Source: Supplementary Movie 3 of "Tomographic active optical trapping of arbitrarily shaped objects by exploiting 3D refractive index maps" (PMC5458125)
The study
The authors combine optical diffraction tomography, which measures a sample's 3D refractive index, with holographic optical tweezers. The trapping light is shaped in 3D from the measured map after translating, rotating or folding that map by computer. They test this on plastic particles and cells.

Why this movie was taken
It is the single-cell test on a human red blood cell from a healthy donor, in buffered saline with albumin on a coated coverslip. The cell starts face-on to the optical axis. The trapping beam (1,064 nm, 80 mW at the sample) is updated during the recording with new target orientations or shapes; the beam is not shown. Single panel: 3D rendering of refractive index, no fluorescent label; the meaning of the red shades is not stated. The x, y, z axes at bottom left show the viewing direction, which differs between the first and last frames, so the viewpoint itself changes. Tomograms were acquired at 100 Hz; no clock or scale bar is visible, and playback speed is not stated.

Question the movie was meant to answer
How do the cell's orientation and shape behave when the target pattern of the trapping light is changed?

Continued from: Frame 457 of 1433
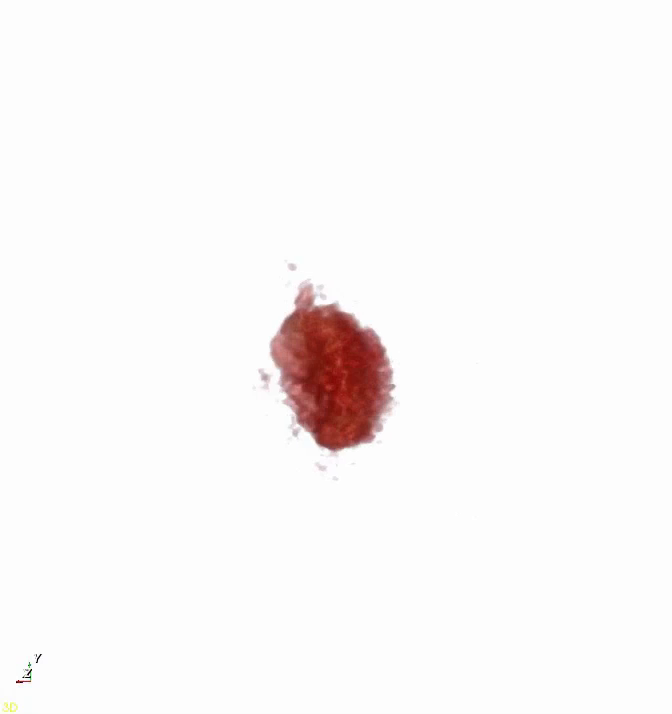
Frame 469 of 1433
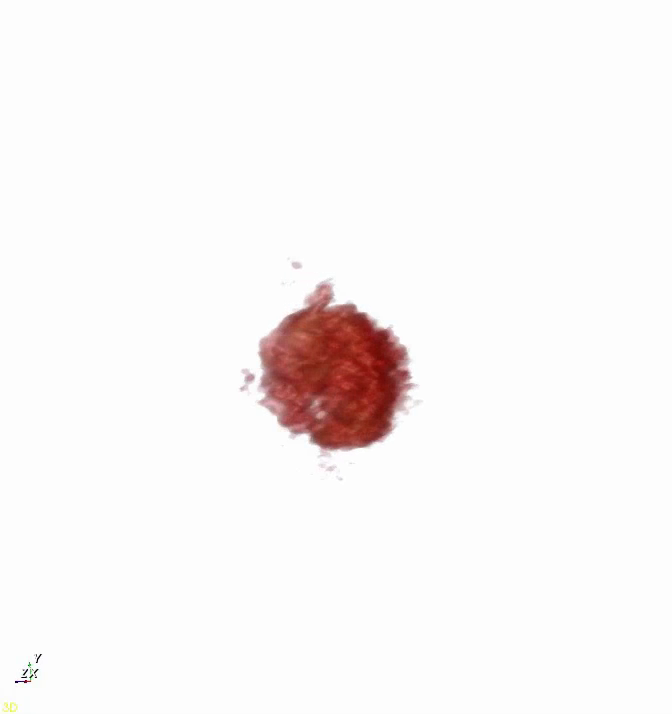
The red blood cell shows no fresh trap response; it remains the flattened body left by the turn. The axes swing steadily from an oblique view back toward x, and the cell broadens by about a quarter until its breadth roughly matches its height along y, which holds. This reversal of the earlier narrowing fits the broad face of a disc standing near edge-on to the beam, although smearing along z probably adds breadth.

The pale gap reopens late, again low on y and toward +z, so it is a fixed feature that the oblique rim had hidden, not a pore opening. Its small, ragged, off-centre form is a poor match for a broad central dimple, so a reconstruction gap or distorted dimple remains possible. The edges facing along z are frayed while the bottom is smoother. Echinocyte spicules should surround the cell, so poor depth resolution is likelier. A mild bend cannot be excluded.

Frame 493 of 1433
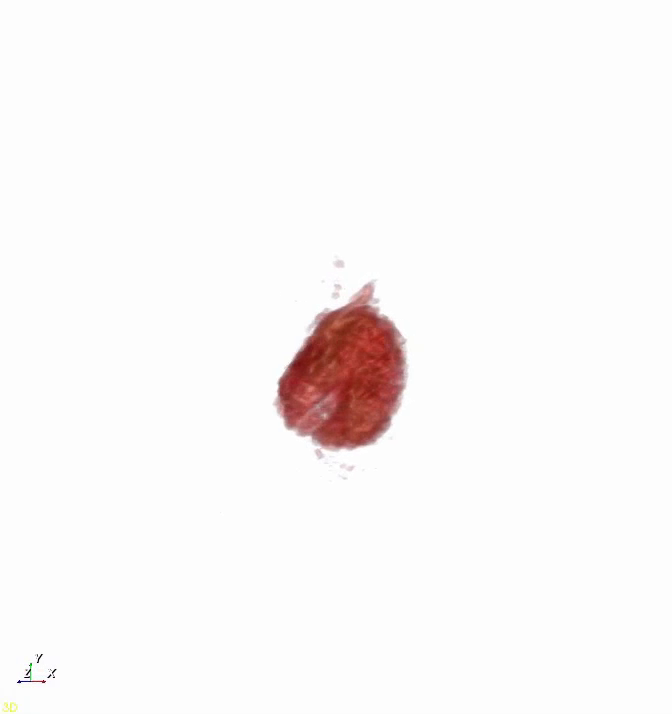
The red blood cell shows no new trap response, but an oblique view between x and z refines how the turned body sits. As the axes keep swinging, the cell holds its breadth at first, then narrows late by about a sixth with its height along y unchanged, repeating the earlier foreshortening and again arguing against a rounded cell.

The straight, slanting upper flank returns, and the pale gap draws out into a clouded slit almost parallel to it. Smearing along z would run across this view, not along that slant, so depth blur alone does not explain the shared direction. The torqued disc may therefore have tilted a little about z as well as turned about y, with the flank being part of a broad face and the slit a shallow trough at its thin dimple. A mild crease in the compliant membrane would look similar, and a reconstruction gap remains possible, so folding is not shown.

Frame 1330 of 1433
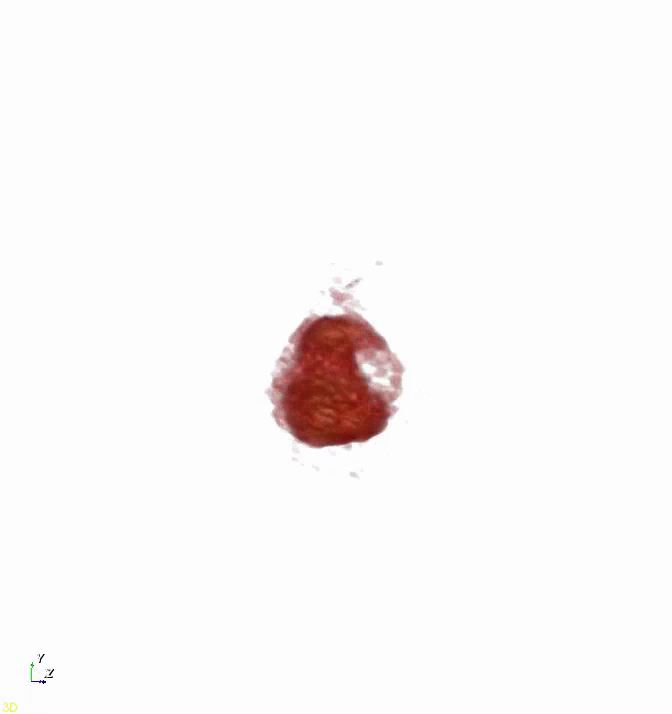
The red blood cell turns about the beam axis, bends, and then turns on in its bent form, giving most of its response to the trap in this interval. The viewpoint is still, along z, during each of these movements, so they belong to the cell. Standing on edge, it swings its long axis in three abrupt steps, near frames 532, 592 and 660, from upright along y to about 80° away. Its length stays within a few percent, as expected if torque turns the disc largely as a unit. A single-beam trap is predicted to give no aligning torque about the beam [PMC9867239], so a shaped target is the likely cause.

Between about 830 and 985 the cell shifts toward −x, lengthens by about 6%, then becomes about 7% shorter than before. One end becomes about half as thick again as the other, and the profile bends. A folded target could do this by bending the bilayer and shearing its spectrin network while liquid haemoglobin moves toward the thick end. The bend shows across the beam, so depth blur cannot explain it.

Near 1150, 1213 and 1280 three more steps turn the bent cell about 90° further in the same sense, bringing the thick end to −y. A notch on its −x flank deepens to about a tenth of its length, so the shape is still adjusting. As the viewpoint then turns obliquely toward x, a pale hollow opens on +z. The strong contrast again argues against lysis.

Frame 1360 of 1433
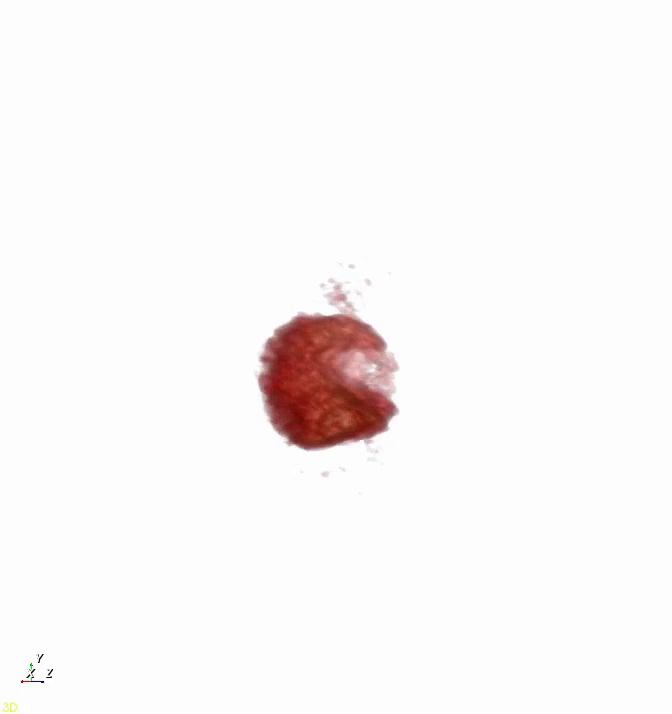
The red blood cell shows no new trap response that can be separated from the moving viewpoint, but this swing shows that the bent cell still stands on edge to the beam. As the axes pass from an oblique view, through the view along x, to an oblique view beyond it, the cell broadens by about a quarter, is widest when seen along x, then narrows again, while its height along y holds. A disc returned to face-on would be narrowest there, so that reading fails, although depth blur exaggerates the breadth.

The two haemoglobin-rich lobes now join into a C-shaped body, closed on one side and opening toward +z around a pale hollow with a sharp lower lip. A folded or cupped membrane would look like this, and it fits the bent profile already seen along z: the bilayer bends and the spectrin network shears without much change in area. The hollow itself is less certain than the bend, because conventional tomography of red cells can leave empty artefacts where information along the beam is missing [PMC8126562]. The tuft persists with the body, so this is probably one static tomogram.

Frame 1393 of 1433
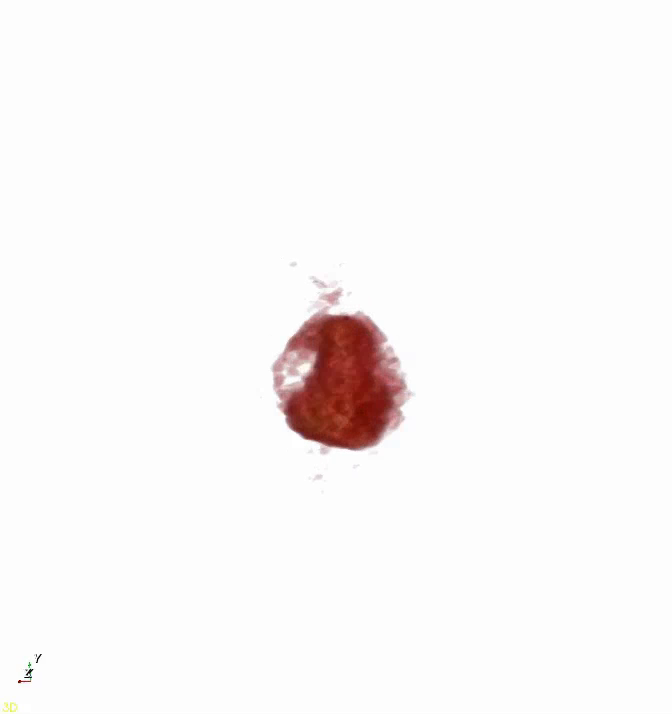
The red blood cell shows no new trap response, but the viewpoint now passes straight along z from the far side and shows the bend in clear profile. The cell narrows to little more than half its height along y and takes a J shape, with a thick lower lobe projecting toward −x, a slimmer upper arm and a notch between them. It mirrors the profile seen from the near side before this tour, as one fixed body should. Both dimensions lie across the beam, so depth blur is a poor explanation and a real bend of the bilayer and its spectrin network is more likely. The viewpoint then moves to a roughly matching angle beyond z, where the cell broadens to within about a tenth of its earlier width, with its height unchanged, as expected for a body on edge.

The pale hollow lies toward +z near mid-height and runs into the −x notch as the view turns, so the two are probably one concavity. The haemoglobin-rich mass spreads into a small upper and a broad lower lobe around it. That fits a crease across the disc and would help explain the shortening along y. Thin, pale material partly closes the hollow on +z, so its depth there remains uncertain.

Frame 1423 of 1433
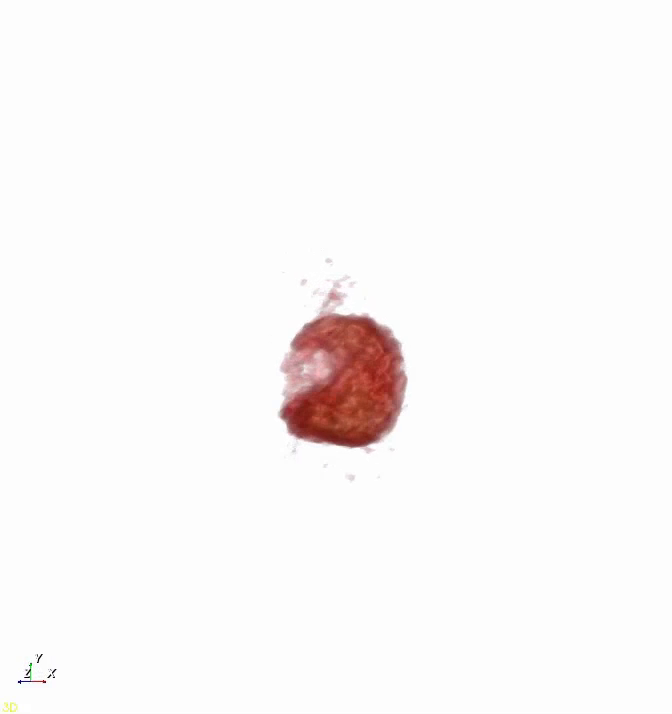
The red blood cell shows no new trap response, but this turn of the viewpoint agrees with a bent body standing on edge. As x reverses in the axes while z keeps its side, the cell broadens by about a quarter, is widest when seen along x, then narrows quickly to about its starting width, with its height along y unchanged. The cell's long horizontal direction is therefore near z; depth blur exaggerates this. A disc returned to face-on would be narrowest in the view along x.

The pale hollow stays toward +z, and at the broadest view it breaks the edge as a notch between the two haemoglobin-rich lobes, which remain joined on the far side. A crease would look like this, with the bilayer bent and the spectrin network sheared, and it agrees with the J-shaped profile seen along z. A pale veil still spans the mouth, so rim lost to poor depth resolution may make the hollow look deeper than it is, without accounting for the bend. The strong contrast again argues against lysis.

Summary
A red blood cell is concentrated haemoglobin inside a bilayer pinned to a spectrin-actin network. Haemoglobin's high refractive index lets light pull on the cell; the membrane bends and shears readily but resists area change. No clock is shown, so times are frame numbers.

In frames 1–130 the viewpoint circles what is almost certainly one static tomogram of a biconcave, slightly oval disc. With the axes fixed along z, the cell jumps sideways and tilts at 196, then narrows in steps near 226, 259, 285, 319 and 350 until it stands near edge-on. A second tour (about 382–505) confirms this: the cell is broad along x and less than half as wide as tall along z. Three steps near 532, 592 and 660 then turn its long axis about the beam by about 80°. After a third tour (694–817) it shifts, lengthens briefly, and between about 900 and 985 shortens and bends, with one end thicker. After a fourth tour (1006–1126), three steps near 1150, 1213 and 1280 turn the bent cell about 90° further in the same sense, while a notch deepens. The last tour, from 1315, shows a J-shaped body still on edge. Contrast stays strong, arguing against lysis.

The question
The cell's orientation changes in abrupt steps separated by holds, first about y and then about z. During the first turns about z its length stays within a few percent, so it turns largely as a whole. Edge-on alone would be weak evidence, because a single beam is predicted to turn a red cell that way; but such a beam is predicted to give no aligning torque about its own axis [PMC9867239], so the regular steps about z point to the shaped targets. The shape also changes: the cell bends, stays bent through a further 90° of turning, and is about 9% shorter along y than before. The bend is resolved across the beam, so it is well supported. The pale hollow on +z is less so, because conventional tomography can leave empty artefacts in red cells [PMC8126562]. The beam is hidden, so no step can be matched to its target, and release was not seen.

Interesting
The disc is oval along a slanted in-plane axis from the start, about 15% longer than wide, and views from both faces agree. This could be natural asymmetry of the spectrin network or mild trap strain; I am fairly sure of the shape but not its cause. Imaging the same cell untrapped and at several powers would separate them.

The bent cell's two ends are unequal, and its notch deepens while it is being turned. The crease position could reflect local skeletal stiffness or an off-centre target, and the deepening could be slow yielding of the membrane and its skeleton or a changing target. My confidence is low. Folding one cell along different axes, with a membrane-bound bead as a landmark, then releasing it, would test for a preferred line and for shape memory.

The turns recur at regular spacing, about 30 frames apart about y and 65 about z, with little drift between. The cell probably settles quickly at each target, with viscous drag setting the turning time, although cuts between recordings could sharpen the steps. My confidence is moderate. Time-stamped tomograms synchronised to beam updates, at different medium viscosities, would test it.

